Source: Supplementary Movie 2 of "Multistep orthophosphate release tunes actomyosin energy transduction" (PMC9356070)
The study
The authors ask how release of phosphate from myosin's active site relates to the power-stroke, the swing of its lever arm. They combine modelling, single-molecule fluorescence and high-speed atomic force microscopy (AFM) of purified rabbit skeletal muscle proteins.

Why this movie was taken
It is the ADP condition, with no added phosphate, vanadate or inhibitor. Heavy meromyosin (HMM, a two-headed myosin fragment) lies on actin filaments on a lipid bilayer over mica. In the approach drawn below the panels, the two heads of one HMM bind two roughly parallel filaments. ADP was 1–10 µM (exact value for this movie not given). There is no fluorescence; colour shows height. Panel a: AFM image. Panel b: the same view as a filtered surface plot with equal-height contours. Panel c: as b, with clock, a + (barbed end of actin) and, in some frames, green lines marking actin and lever arm direction. The models below label F-actin, myosin-ADP and the measured angle. Stated imaging rate about 150 ms per frame; printed clock 0.15 to 6.60 s. Scale bar probably 30 nm, as in the related figure.

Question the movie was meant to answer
With ADP, what angle does the lever arm make with actin, and does it change over time?

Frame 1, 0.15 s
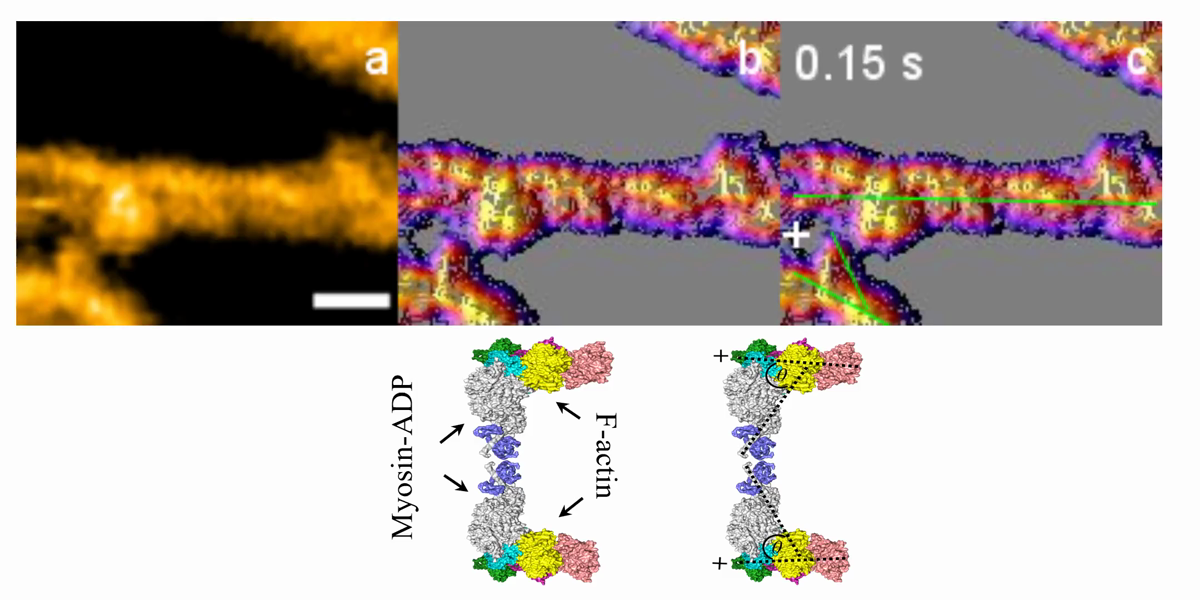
Muscle myosin II pulls on actin by gripping it with a motor domain and swinging its light-chain-bound lever arm toward the filament's barbed end. From other work, a head with ADP and phosphate binds weakly, phosphate release accompanies strong binding and force generation, and loss of ADP leaves the rigor state. Supplying ADP without phosphate should therefore favour strongly bound, post-power-stroke heads. The experiment asks what lever arm angle this state holds, and whether it wanders or swings back. An HMM whose two heads hold neighbouring filaments lays its lever arms flat, where the AFM tip can follow them.

Here, HMM is apparently already attached. A tall mass sits on the side of the central filament facing its lower neighbour, and that neighbour sends a narrow projection back toward it. These are probably the two heads of one HMM, although the junction between them is faint. The authors' lines mark only the lower lever arm, leaning toward the barbed end at roughly 35–40° to actin by my estimate, as expected after the stroke. The upper lever arm is not marked. Height reveals shape but not the bound nucleotide, so ADP occupancy is inferred from the solution, and one frame cannot show whether the angle is stable.

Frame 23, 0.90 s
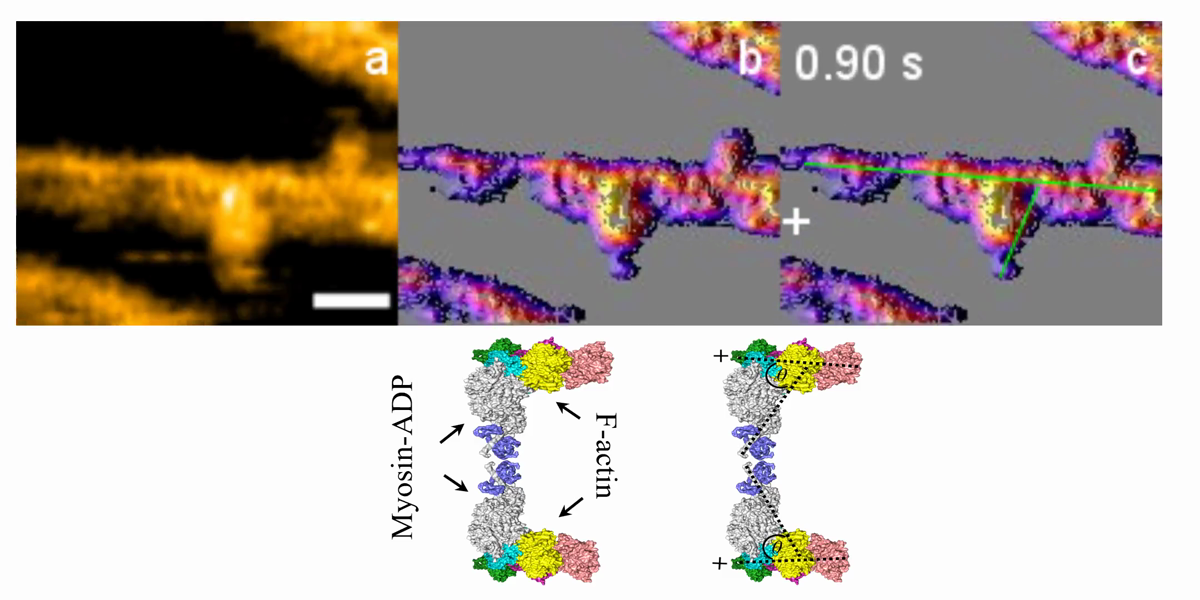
The HMM first holds both filaments, then loses its bridge and is found at a new site on the central filament. Up to 0.60 s the two heads stay in place and their masses approach and intermittently touch, which strengthens the case for one two-headed molecule. The marked lever arms keep leaning toward the barbed end, as expected for post-stroke heads. By my estimates the upper goes from 48° at 0.30 s to 57° and then 61° at 0.60 s, while the lower stays at 48°, so here one lever tilts without the other.

At 0.75 s the lower filament's projection is largely gone. By 0.90 s the upper mass sits about 43 nm toward the pointed end, while the other protrusion on that filament has hardly moved, so drift is unlikely. The distance is not far from actin's half-helical repeat of about 36 nm (PMC11296705), which brings similar sites back to the same side. The direction is opposite to myosin II's usual one and there is no ATP to drive it. Probably the head detached and rebound, perhaps helped by the tip, although a different HMM is possible. The lever now stands steeper, at about 72°, but without a visible second anchor that need not be a stroke reversal.

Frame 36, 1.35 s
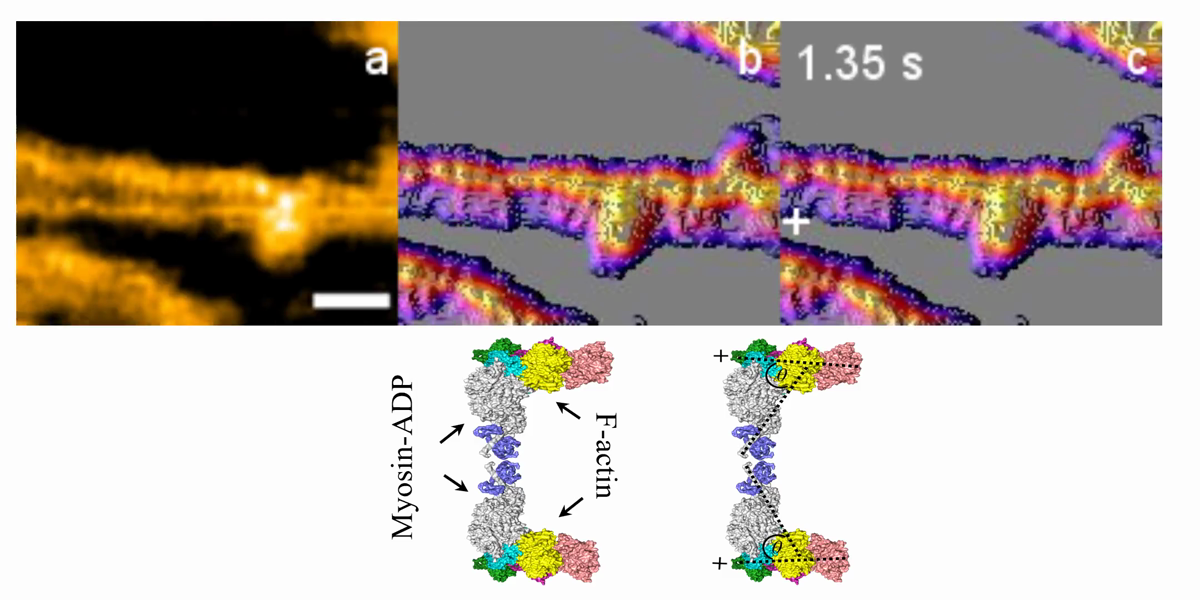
The head stays bound at its new site on the central filament for the whole 0.45 s, with its lever arm still leaning toward the barbed end. Such persistence fits the strong binding expected with ADP. At 1.35 s the mass looks shifted about 20 nm toward the pointed end in panel a, but the neighbouring filaments and the second protrusion shift with it, so that is drift of the view, not a step. Panels b and c still show the earlier placement and seem not to match that scan.

The marked lever angle goes from about 72° to 51° at 1.05 s and about 64° at 1.20 s, by my estimates. This up-and-down change looks like thermal wobble of an unanchored lever, plus tracing error, and gives no sign of a progressive reversal of the stroke. The thin distal tip seen at 0.90 s also disappears, probably because a floppy end was swept by the tip. No bridge to the lower filament re-forms, and the authors mark no angle at 1.35 s. The second head's position remains unclear, so this stretch tests the paired-head geometry poorly.

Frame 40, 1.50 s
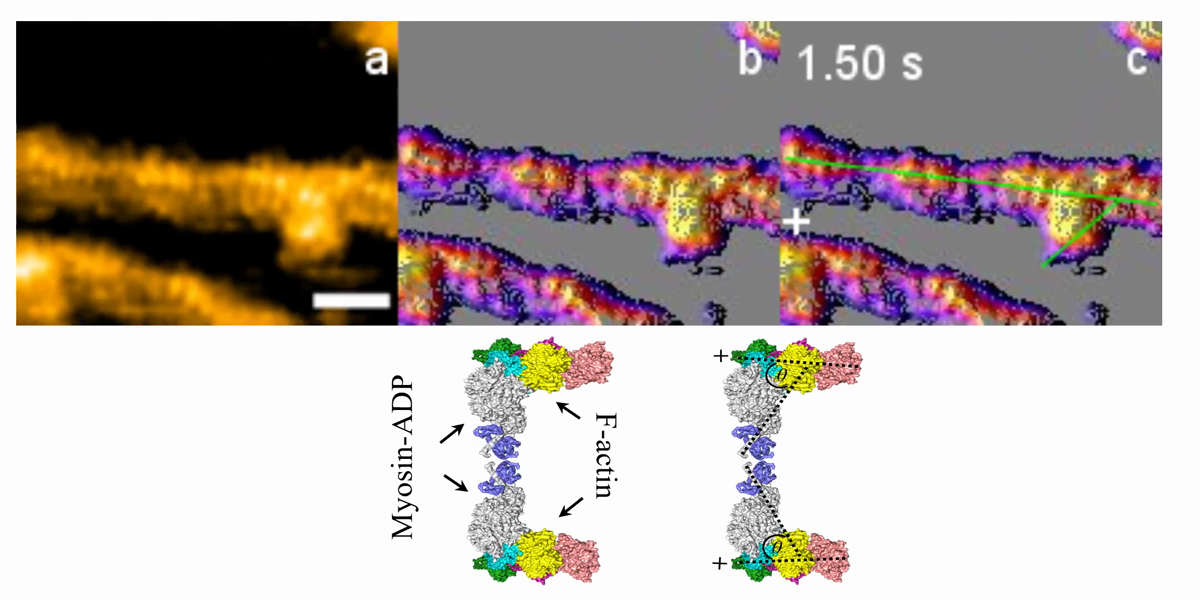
The head stays strongly bound to the central filament, and its lever arm still points toward the barbed end. The authors' lines now give about 47° by my estimate, against about 64° at the last marked frame (1.20 s), and the outer end of the mass has a corner jutting toward the barbed end. This change runs in the post-stroke direction, opposite to a reversal. Coming after swings between 51° and 72°, it still looks like thermal wobble of an unanchored lever, plus uncertainty in tracing a broad mass.

The head's apparent move toward the pointed end is not a step, because the neighbouring filaments shift with it and the second protrusion would have drifted out of view. No bridge to the lower filament is visible, so the second head remains unaccounted for.

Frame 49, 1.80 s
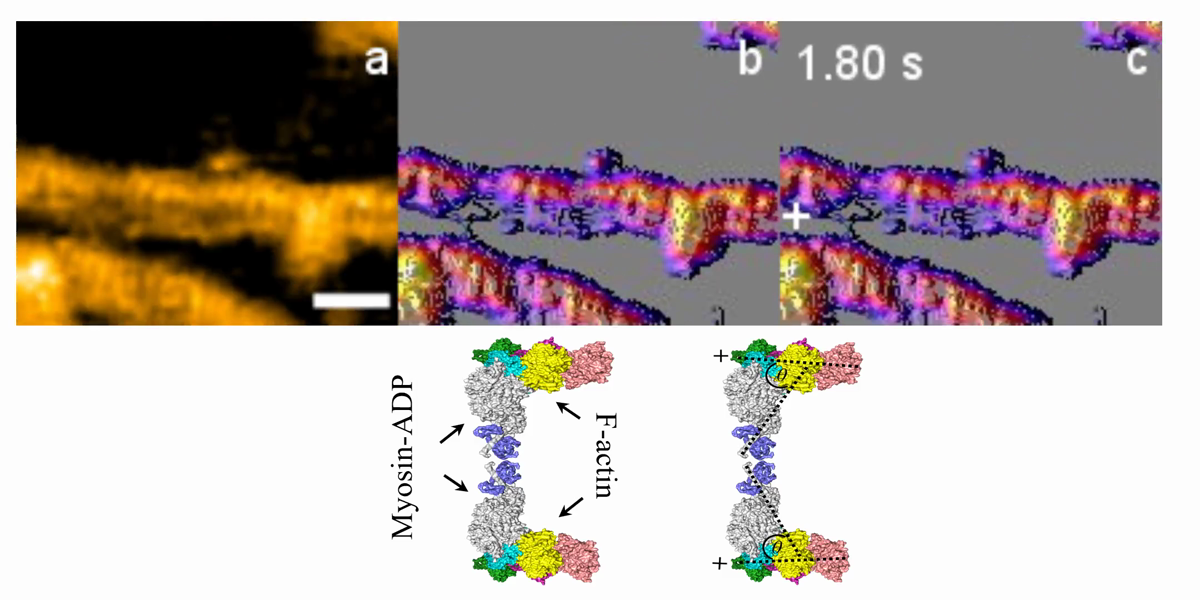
The head keeps its grip on the central filament, but its lever arm has no fixed pose. At 1.65 s the authors' lines put it at about 70° to actin by my estimate, up from about 47° one frame earlier and close to the value at 0.90 s. It still leans toward the barbed end, so this rise probably reflects a lever wobbling about its post-stroke position rather than a stroke reversal. A thin distal extension shows again at 1.65 s and is only a vague fringe at 1.80 s, as expected for a floppy end the tip catches intermittently. No angle is marked at 1.80 s.

The central filament shifts slightly toward its lower neighbour and the head goes with it, consistent with firm attachment, yet no bridge forms. At 1.80 s a small bump appears on the filament's opposite side, about 30–35 nm toward the barbed end, among faint specks. It could be a loosely bound protein or scan noise; one frame cannot identify it as the missing head.

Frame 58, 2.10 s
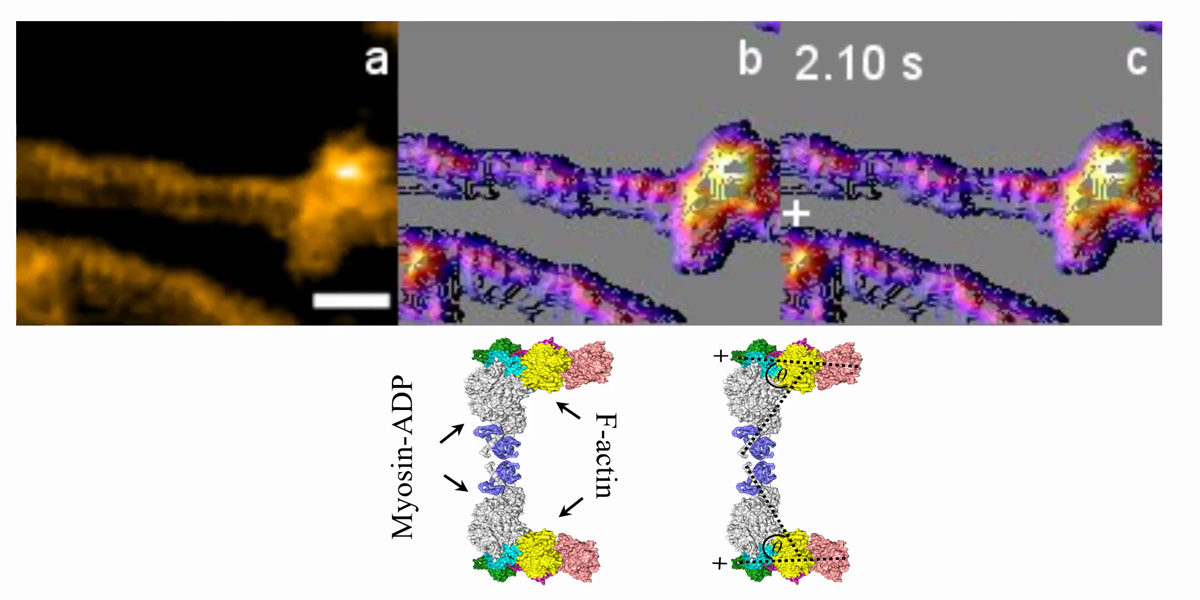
A second protein mass joins the bound head, on the opposite side of the central filament. At 1.95 s a rounded body appears there, about 10 nm toward the pointed end from the head, with a detached streak beyond it, as expected for something moving while the tip scans. By 2.10 s it has become the tallest feature and merges across the actin with the head. It is probably another HMM landing, or the missing second head and other parts of the same molecule settling; height alone cannot tell. The bump seen at 1.80 s is gone, so it may have been this same mobile protein, but that link is a guess.

The original head keeps its site and its lever still leans toward the barbed end, at about 58° by my estimate at 1.95 s, within the earlier range. No angle is marked at 2.10 s and no bridge forms. The filaments look dimmer probably because the height scale was reset, not because actin was lost.

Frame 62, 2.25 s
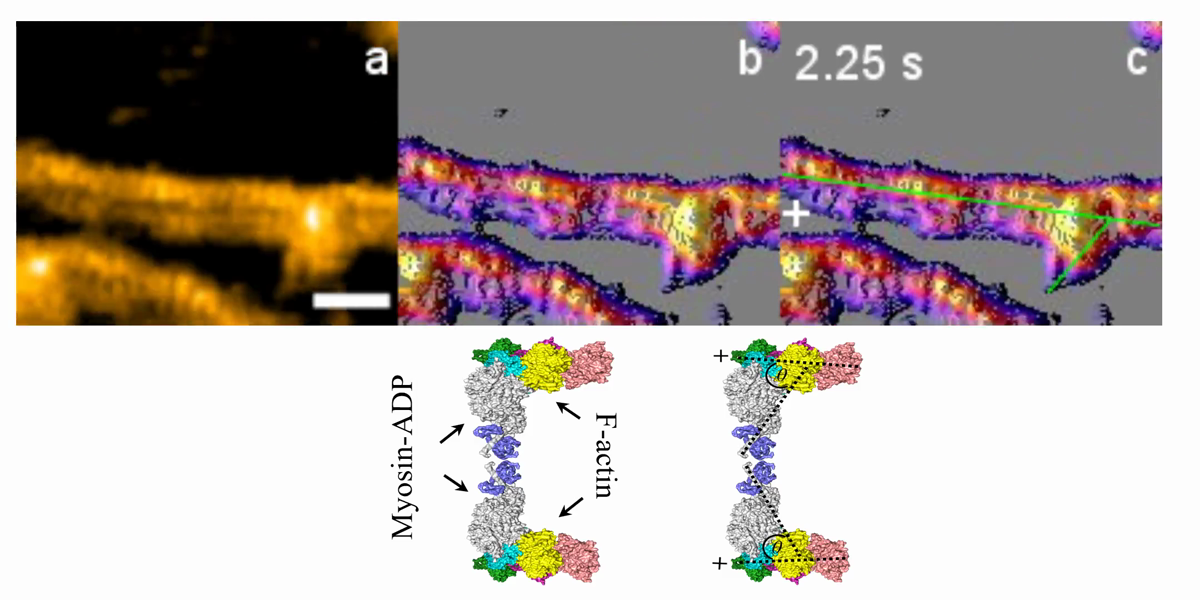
The visitor has left, while the original head keeps its grip on the central filament. The tall mass that joined across the actin at 2.10 s is gone one scan later, so it stayed only about 0.15–0.3 s. That argues against the earlier suggestion that it was settling there. A weakly held HMM, a floppy part of the same molecule or protein knocked off by the tip would all fit. Faint streaks off the filament toward the barbed end could be mobile protein, but nothing links them to it. The actin regains its brightness as the tallest object leaves, supporting a height-scale reset.

The head's outer part tapers to a point toward the barbed end, and the authors' lines put its lever at about 57° by my estimate, almost the same as at 1.95 s. The encounter therefore left no detectable lasting change in the post-stroke lean. No bridge reaches the lower filament, so the second head is still unaccounted for.

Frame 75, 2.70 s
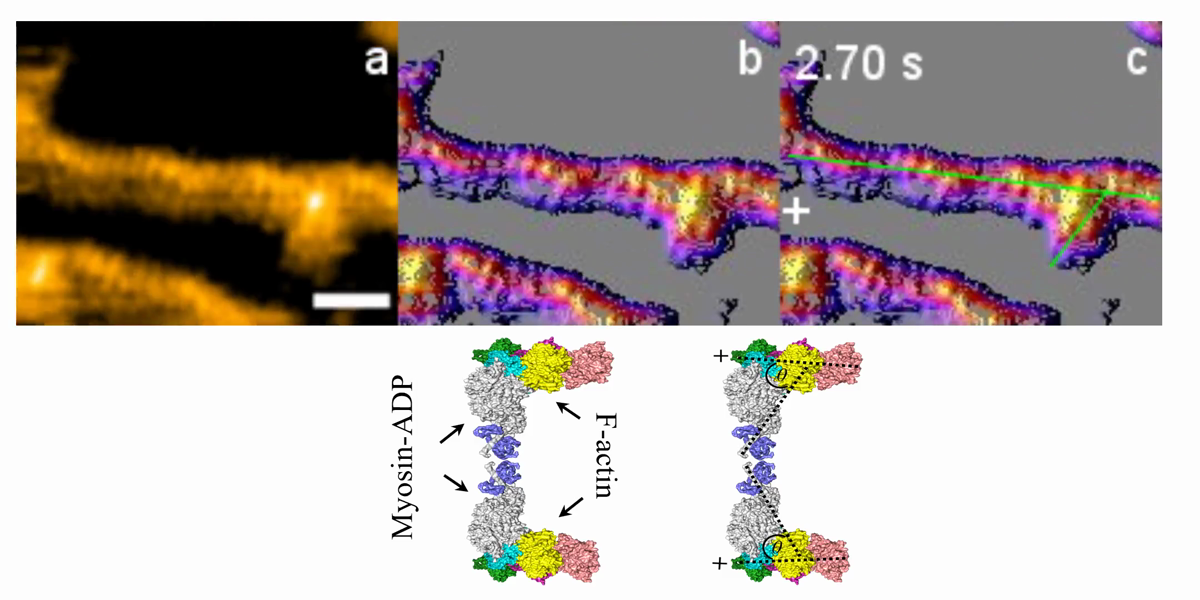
The head stays strongly bound and keeps its post-stroke lean through a third second of the movie. By my estimates the authors' lines give about 57° at 2.25 s, 62° at 2.40 s, and 60° at both 2.55 and 2.70 s, a narrower wobble than before and no trend toward reversal. At 2.55 s the mass briefly resolves into two high points, perhaps motor domain and lever or light chains, but this lasts one scan and could be noise.

The central filament shifts roughly 8 nm away from its lower neighbour, which barely moves, and the head travels with it. That is local movement on the bilayer rather than drift of the whole view, and it fits the lack of a visible bridge.

New protein appears on the filament's opposite side near the barbed-end edge of view at 2.40 s and persists through 2.70 s, unlike the brief visitor. It may be another HMM or a filament entering view; a link to the earlier streaks is only a guess.

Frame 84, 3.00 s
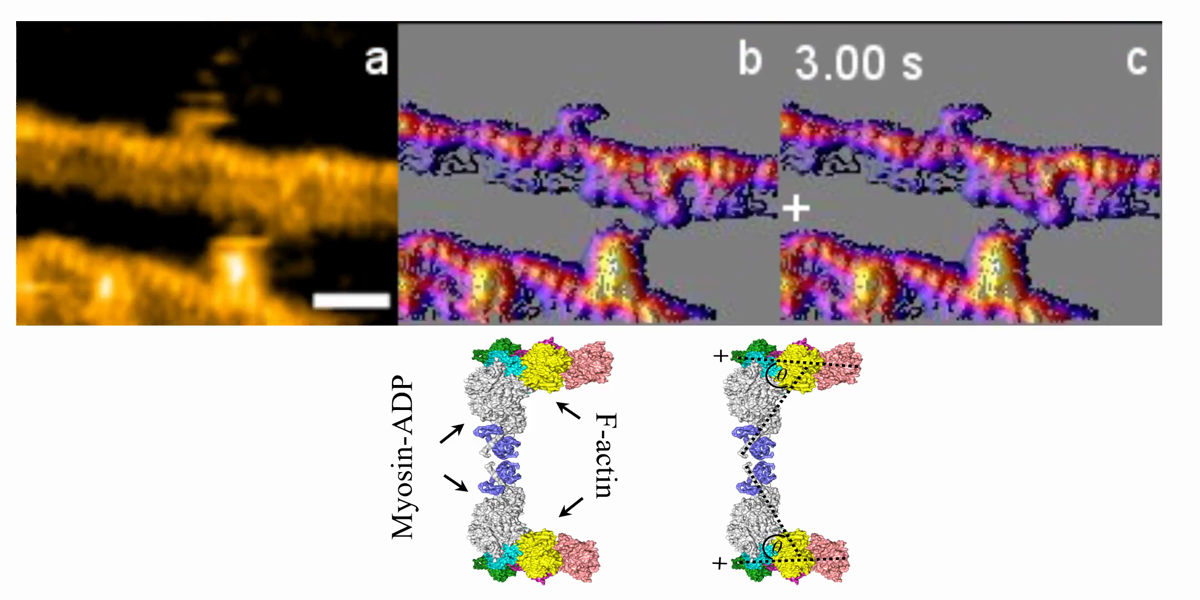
The head keeps its grip and post-stroke lean through 2.85 s, at about 60° by my estimate, then drops out of its site for one scan. At 3.00 s the view has jumped about 26 nm, carrying the lower filament's outline and its existing tall spot toward the pointed end together. Allowing for that, the place on the central filament where the head should be is bare. A low bump lies about 35 nm nearer the barbed end, and a tall, nearly upright mass stands on the lower filament, reaching toward that bump.

The bump's distance from the old site is close to actin's half-helical repeat, so the HMM may have let go and caught a neighbouring equivalent site, with its missing second head docking on the lower filament. A different HMM is equally possible, and the tip may have knocked the first one off during the jump. A small gap remains, so a restored bridge is not shown. The flat, streaked tip of the new mass suggests movement during scanning. Without a marked angle, this is detachment or rearrangement, not evidence of stroke reversal.

The protein near the barbed-end edge disappears while a streaky protrusion appears mid-filament, suggesting loosely held protein.

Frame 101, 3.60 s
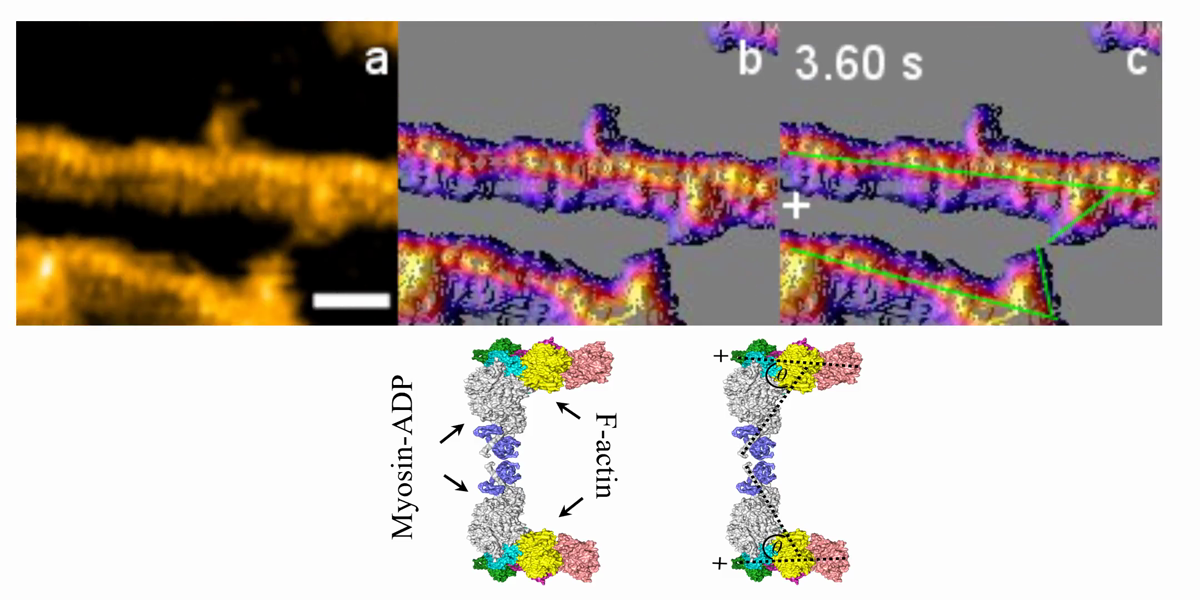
A head is back at the site held until 2.85 s, and the paired-head bridge re-forms from it, restoring the geometry the experiment needs. At 3.15 s the tall head on the central filament looks about 20 nm farther toward the pointed end, but the view has shifted by nearly that much. Measured from the lower filament's tall spot it lies at about 104 nm, against 109 nm at 2.85 s. Probably the same head rebound where it had been, although a different HMM could have taken that site. The upright mass on the lower filament has gone after one scan, so it was not a settled docking. The head's streaky tip reaches across, a second mass on the lower filament meets it by 3.30 s, and the pair persists through 3.60 s, probably as one HMM whose free head has caught the second actin.

Both levers lean toward the barbed end. By my estimates the authors' lines give 63°, 58° and 44° for the upper, and 49° then 64° for the lower. As these angles change, the upper head moves about 6 nm toward the pointed end relative to the lower filament. Sliding of one filament past the other would tilt linked levers in opposite directions like this, without a stroke reversal. A thin gap reappears at 3.60 s. The pair's larger shift toward the barbed end is a view shift, since the lower filament and its tall spot move too.

The loose protein across the central filament is absent at 3.30 s. It stands about 70 nm from the head at 3.45 s and about 40 nm at 3.60 s, probably by letting go and rebinding.

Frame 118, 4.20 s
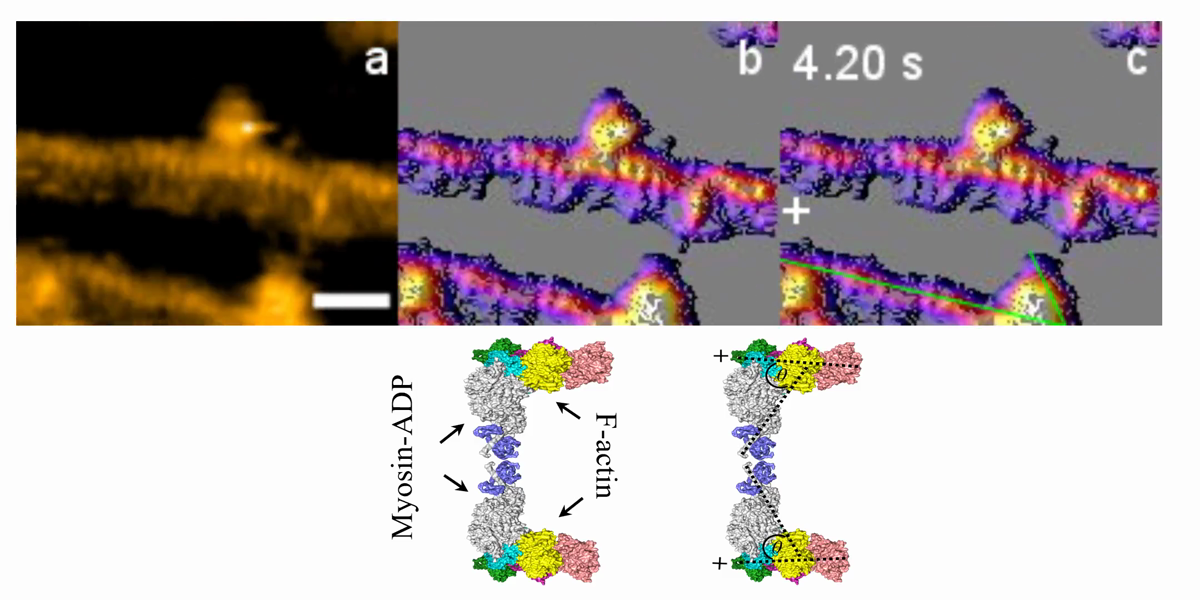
The HMM holds both filaments for another 0.6 s, as expected for strongly bound ADP heads. The facing masses keep their places on the two filaments, with faint contact at 3.90 and 4.05 s and only specks between them by 4.20 s, so the junction is probably flexible and poorly caught by the tip. Both levers still lean toward the barbed end. By my estimates the upper goes from 44° to about 57° at 3.75 s and stays there at 3.90 s, while the lower goes from 64° to 55° and is 51° at 4.20 s. This opposite change fits linked levers tilting together, and shows no shared reversal. Each head goes unmarked in some frames, and neither is marked at 4.05 s.

Across the central filament, the protruding protein grows tall at 3.75 s, is cut into streaks at 3.90 and 4.05 s, and reappears at 4.20 s, about 30–35 nm from the head. Probably an HMM stays anchored there while its free parts swing or are swept by the tip, although rebinding is possible.

